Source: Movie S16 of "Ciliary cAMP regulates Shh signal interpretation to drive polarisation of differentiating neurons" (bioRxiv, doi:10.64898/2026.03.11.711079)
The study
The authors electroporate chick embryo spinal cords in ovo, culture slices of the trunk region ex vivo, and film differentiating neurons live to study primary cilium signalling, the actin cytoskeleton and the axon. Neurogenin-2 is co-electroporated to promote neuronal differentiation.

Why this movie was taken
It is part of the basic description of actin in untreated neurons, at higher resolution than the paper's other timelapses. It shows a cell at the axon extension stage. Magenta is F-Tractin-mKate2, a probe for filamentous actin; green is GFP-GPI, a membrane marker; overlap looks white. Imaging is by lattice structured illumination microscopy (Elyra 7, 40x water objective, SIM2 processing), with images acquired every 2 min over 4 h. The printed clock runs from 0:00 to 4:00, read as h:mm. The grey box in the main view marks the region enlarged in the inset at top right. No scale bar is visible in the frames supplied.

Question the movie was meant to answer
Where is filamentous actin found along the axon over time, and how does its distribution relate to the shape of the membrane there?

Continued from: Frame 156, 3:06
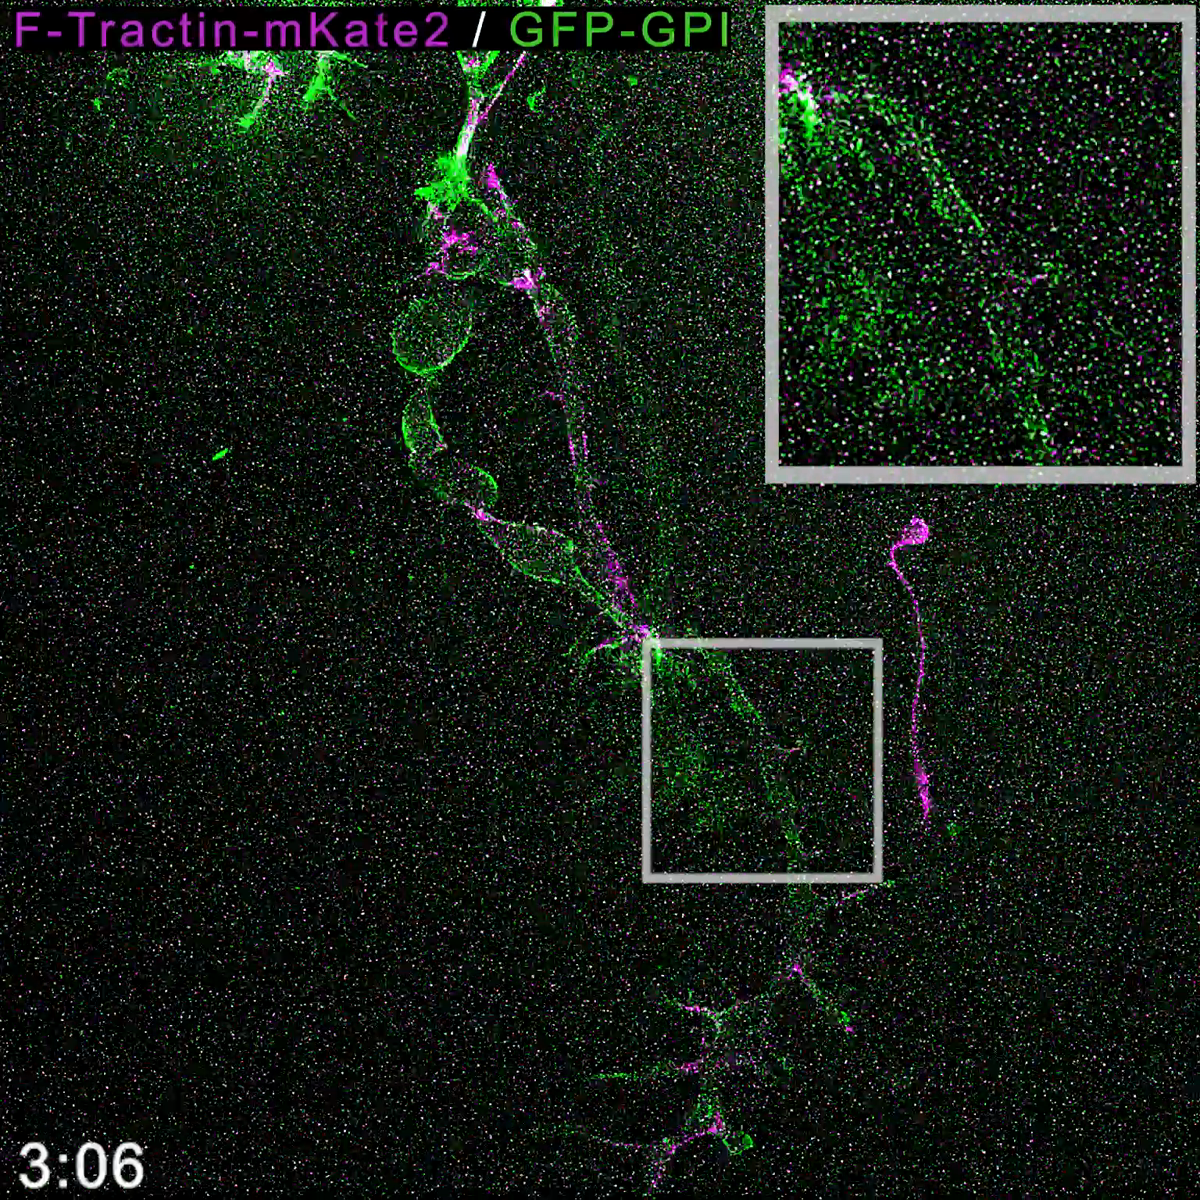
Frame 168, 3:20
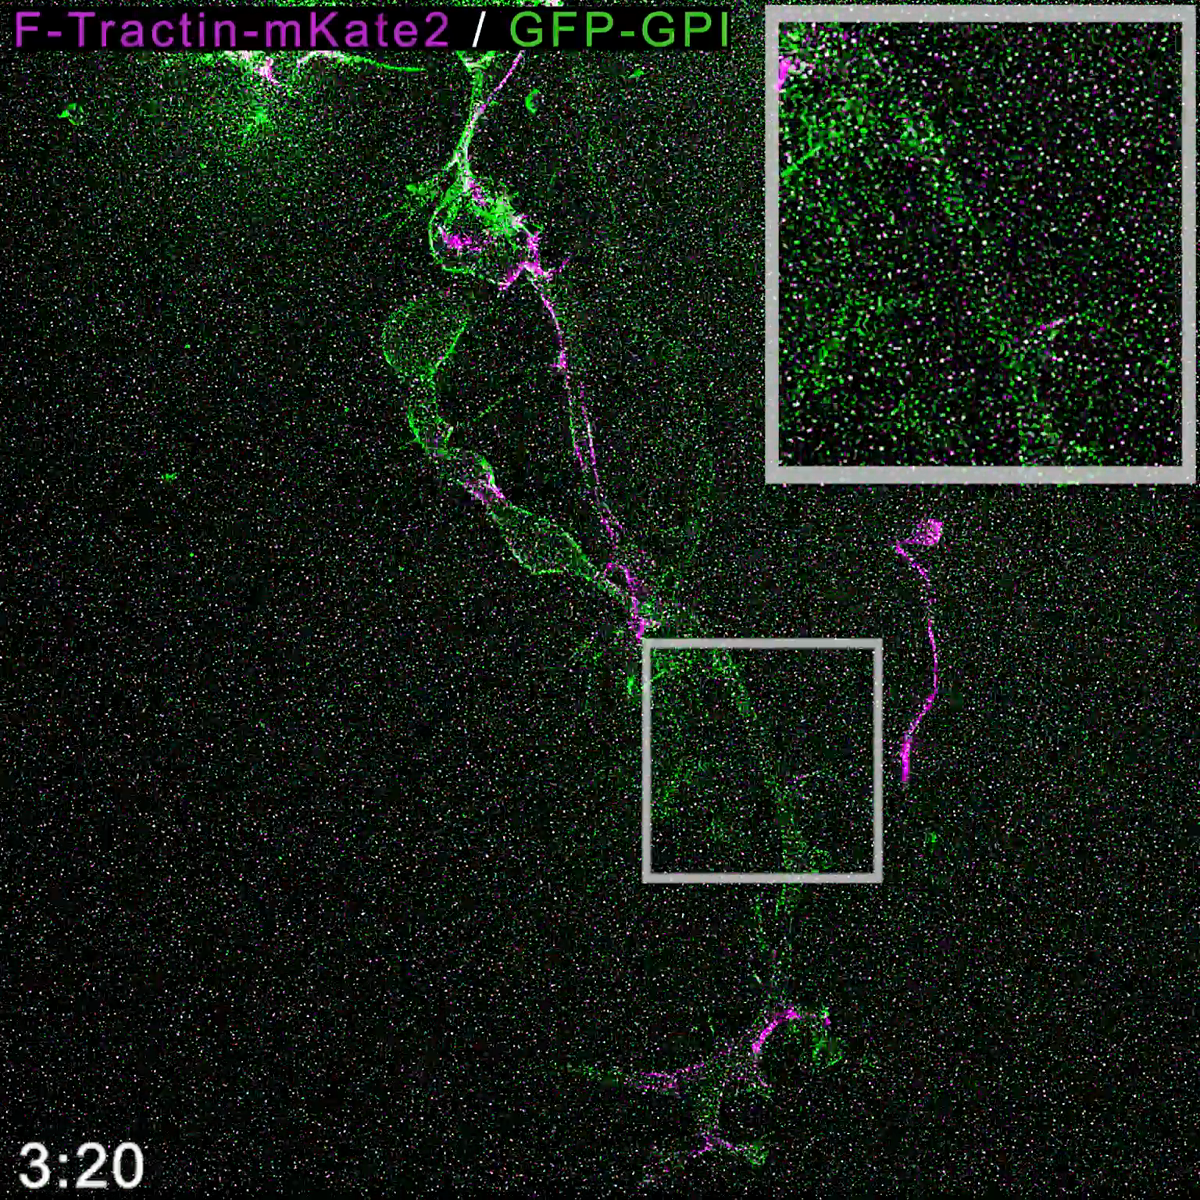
The axon and the second axon both narrow close to their origins as actin reorganises. Behind the shaft swelling, F-Tractin condenses into a dense patch from 3:10 while the small bulge just cell-bodyward shrinks, and the patch loosens by 3:20. This strengthens the case for local cortical contraction, although myosin remains unlabelled. The second axon's proximal tube thins by 3:18–3:20 with F-Tractin along its length; its side spike lengthens until about 3:14, then shortens to a bump. Its tip loses F-Tractin-rich filopodia by 3:20 without advancing, so growth has paused.

In the enlarged segment, the process at the distal edge is gone by 3:10, but a thin actin-based process at mid-segment lengthens and curves by 3:20, and membrane flares further distally with little F-Tractin.

The fork between the segment and the growth cone persists: its F-Tractin node brightens, shifts toward the growth cone and becomes a curved band by 3:20, with its side branch still attached. Unlike the foci within the segment, this accumulation can be followed from frame to frame, although the whole growth cone region is changing shape around it. The growth cone reaches the field edge again by 3:14, then draws its front back, so its neck is being reshaped rather than steadily extended.

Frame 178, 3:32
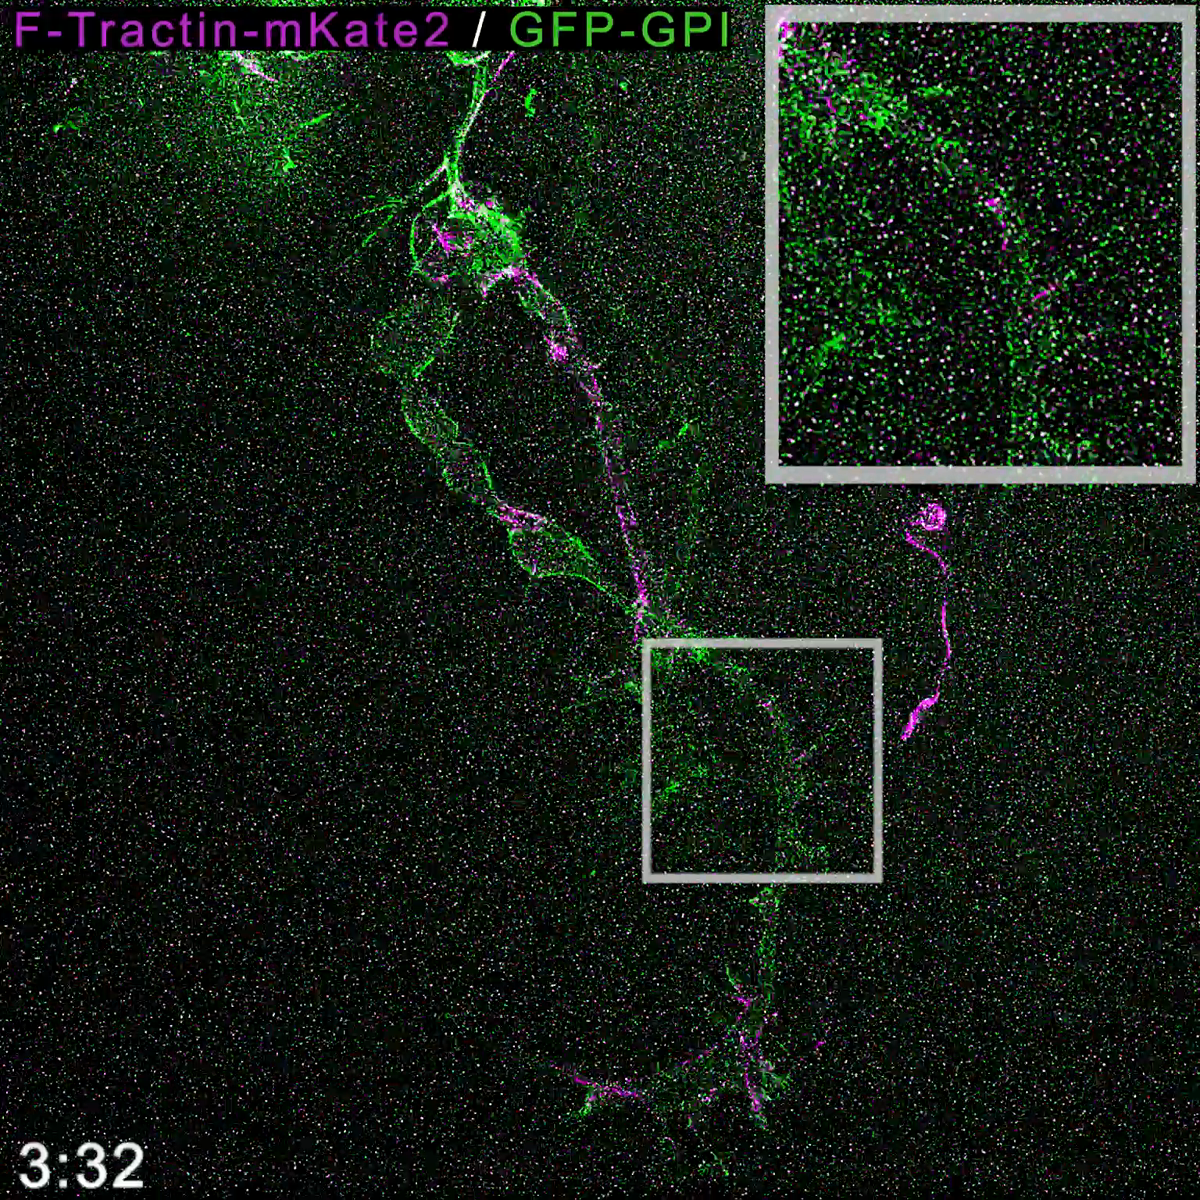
The suspected second axon reverses its earlier narrowing as actin along it breaks into patches. Its tube widens by 3:22; from 3:26 a membrane-lined swelling forms next to the cell body, bounded distally by an F-Tractin focus that is dense by 3:32. Cytoplasm probably enters the tube and is held back by a contractile cortex, though neither flow nor myosin is measured. A mid-tube spike peaks around 3:28 and disappears. The tip at the second bend compacts without advancing, so growth remains paused.

In the first axon, F-Tractin weakens at the old constriction, which widens, then gathers by 3:28–3:32 at the entrance to the shaft swelling. Constriction has thus shifted distally, by re-formation or movement of the actin.

In the enlarged segment, the shaft bows into a shoulder carrying a small F-Tractin spot by 3:32, while the thin side process straightens, suggesting altered tension. The growth cone's curved neck band breaks up by 3:28 and F-Tractin realigns into separate rods along two branches: remodelling again, not advance.

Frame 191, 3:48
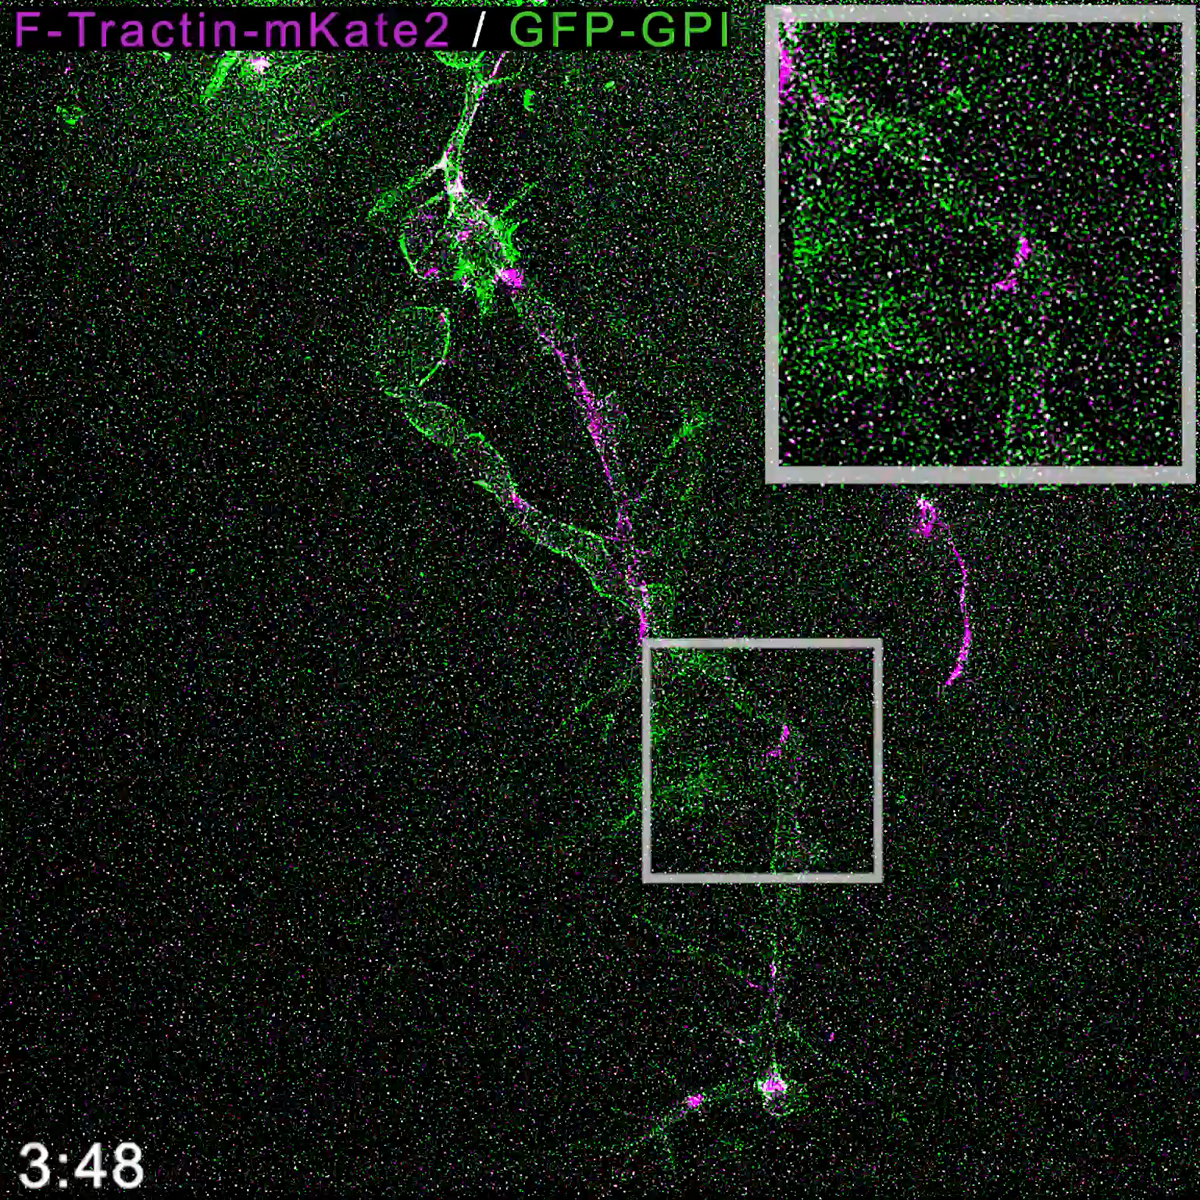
The growth cone compacts. From 3:36 its F-Tractin rods gather into a bright focus at the shaft tip, and by 3:48 this sits within a small rounded knob with thin filopodia left behind it; its front now lies well short of the field edge it reached at 3:14, so the axon has withdrawn. The lateral branch keeps an F-Tractin-rich end until 3:42. A second, inner focus appears along it by 3:40–3:42, so two coexist before the outer one fades by 3:46. This fits dispersal at the branch end with new assembly nearer the main tip better than one focus being pulled in, although the branch may also be shortening.

In the second axon, the swelling beside the cell body persists beyond the loss of its distal F-Tractin focus at 3:34. A narrow neck and a flared wedge form further along by 3:36, and by 3:48 the swelling has merged into a more even tube, with dense F-Tractin at the axon's origin and in mid-tube. Cortical contraction at the base could push cytoplasm forward. The first axon's swelling likewise lengthens to the second bend as its entrance loses F-Tractin.

In the enlarged segment, the shoulder's actin spot and the side process disappear, before a stronger focus with a short arm forms at the bend by 3:48: renewed local assembly.

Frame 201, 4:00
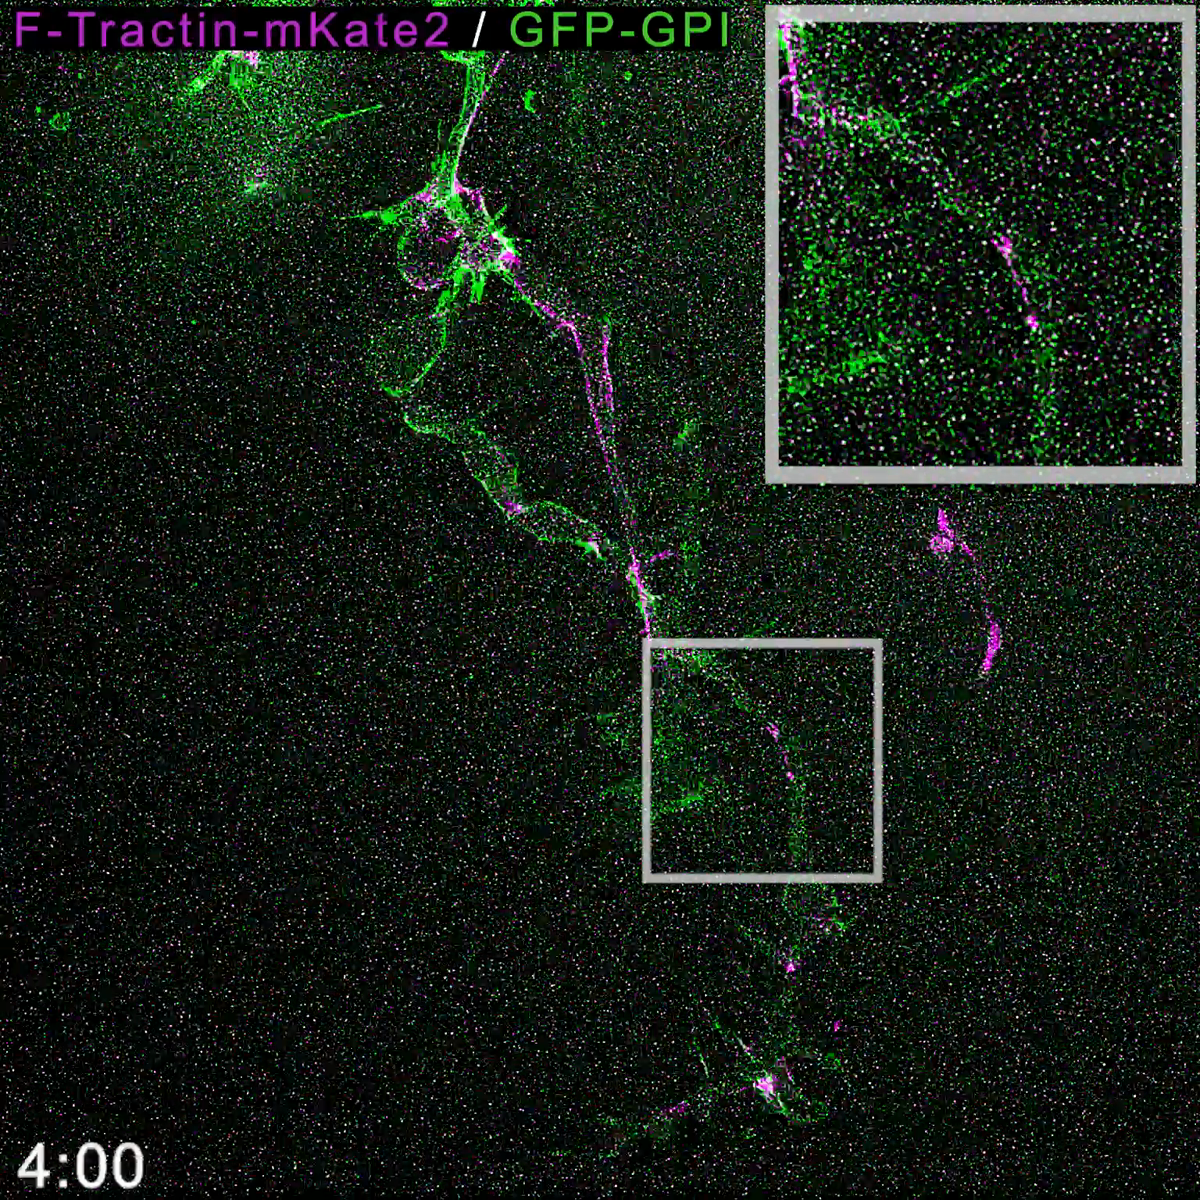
The second axon swells and then narrows as its cortex reorganises. F-Tractin lines both sides of its widened mid-tube by 3:54. By 4:00 a thin, actin-rich shaft remains, with a side process at the shoulder, consistent with contraction displacing cytoplasm. Its end grows an F-Tractin-rich spike at the second bend but does not advance. The first axon's swelling no longer reaches that bend: it ends at a pinch marked by F-Tractin and bunched membrane.

In the enlarged segment, the focus loses its arm by 3:54, then stretches along the shaft and resolves into two linked spots by 4:00 as the bend smooths. The distal spot fits a short-range actin shift or new assembly.

The growth cone's knob reopens into filopodia and lobes around a stationary actin core, while the lateral branch's focus weakens in the last frame. Across the movie, shaft actin is patchy and dynamic; it often accompanies protrusion, withdrawal and narrowing, and it twice clearly left the shaft and entered a side protrusion, but membrane shape can outlast it. Causality remains untested here.

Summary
A newborn, Neurogenin-2-driven neuron keeps remodelling its axon by assembling, moving and dispersing local actin accumulations while the membrane protrudes, withdraws and changes calibre. At 0:00 F-Tractin is patchy along the shaft and strong at the growth cone base. By 0:14 the axon sheds its first proximal side processes. From 0:24 to 1:08 a mid-shaft site serves successive protrusions, on opposite sides by 0:54, and at 1:00–1:06 its F-Tractin passes from the shaft into a protrusion; this recurs at another site at 2:04–2:08. After 1:12 protrusion sites open both nearer to and further from the growth cone.

The growth cone's actin core makes most of its net advance between about 1:02 and 1:58, in small steps between collapse and re-spreading, and edges on until about 2:14. Thereafter it branches and reorients at the field edge, then compacts after 3:36 and ends behind its 2:14 position. Near the cell body, the shaft changes from a slender tube to a chain of swellings and narrowings by about 1:58. A second actin-rich process emerges by 1:04 from a separate actin-rich cell body, extends beside the first axon until 3:06, then pauses. Polymerisation and actomyosin contraction could drive these changes, but neither is measured directly.

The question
This movie answers the question largely by description. Filamentous actin appears in the growth cone core and neck, in discrete foci along the shaft, at bases of side processes, within some protrusions, and beside bends and constrictions (0:00, 0:54, 1:04, 2:08, 4:00). Foci change within minutes. Some appear to migrate from the shaft into a side protrusion (1:00–1:06, 2:04–2:08), and some shift distally along the axon (0:22, 2:16–2:22, 3:02–3:20). Coexisting or cell-bodyward new sites (0:56, 2:12) still favour local assembly over one steadily travelling wave. A focus is in place before a particular process lengthens at 1:18–1:22, yet actin also accompanies withdrawal (0:40–0:44) and narrowing (3:10). Processes, bends and constrictions can outlast it (0:34, 1:08, 2:56). The relation is therefore recurrent but not fixed. Weak shaft signal, 2-minute sampling and focal drift limit tracking; movement of filaments cannot be told from assembly and loss; and causality is untested.

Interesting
1. A second axon emerges from a corner of the neighbouring actin-rich body where F-Tractin had gathered (0:42–1:04), reaches the first axon's second bend (2:56) and remains beside it at 4:00. No bridge is visible between the two bodies after about 2:08, so they are probably two neurons. It may use the first axon as a track. Confidence is moderate for separate neurons, low for contact. Sparse multicolour labelling with volumetric imaging would test both.

2. Proximal swellings change shape and shift distally, with F-Tractin often at their pinches (2:40, 3:10–3:32, 4:00). Cortical contraction may redistribute cytoplasm or bulky cargo. Confidence is moderate for the shape change, low for the mechanism. Labelled myosin, microtubules, nucleus and a cytosolic volume marker, plus acute blebbistatin, would test it.

3. The shaft forms a corner where a side process leaves (2:26), relaxes after that process changes (2:40), and is straight again by 3:00. Transient adhesive processes could steer the shaft by pulling. Confidence is low to moderate, because whole-shaft drift could contribute. Laser cutting of one process, measuring shaft recoil, alongside adhesion markers would test it.

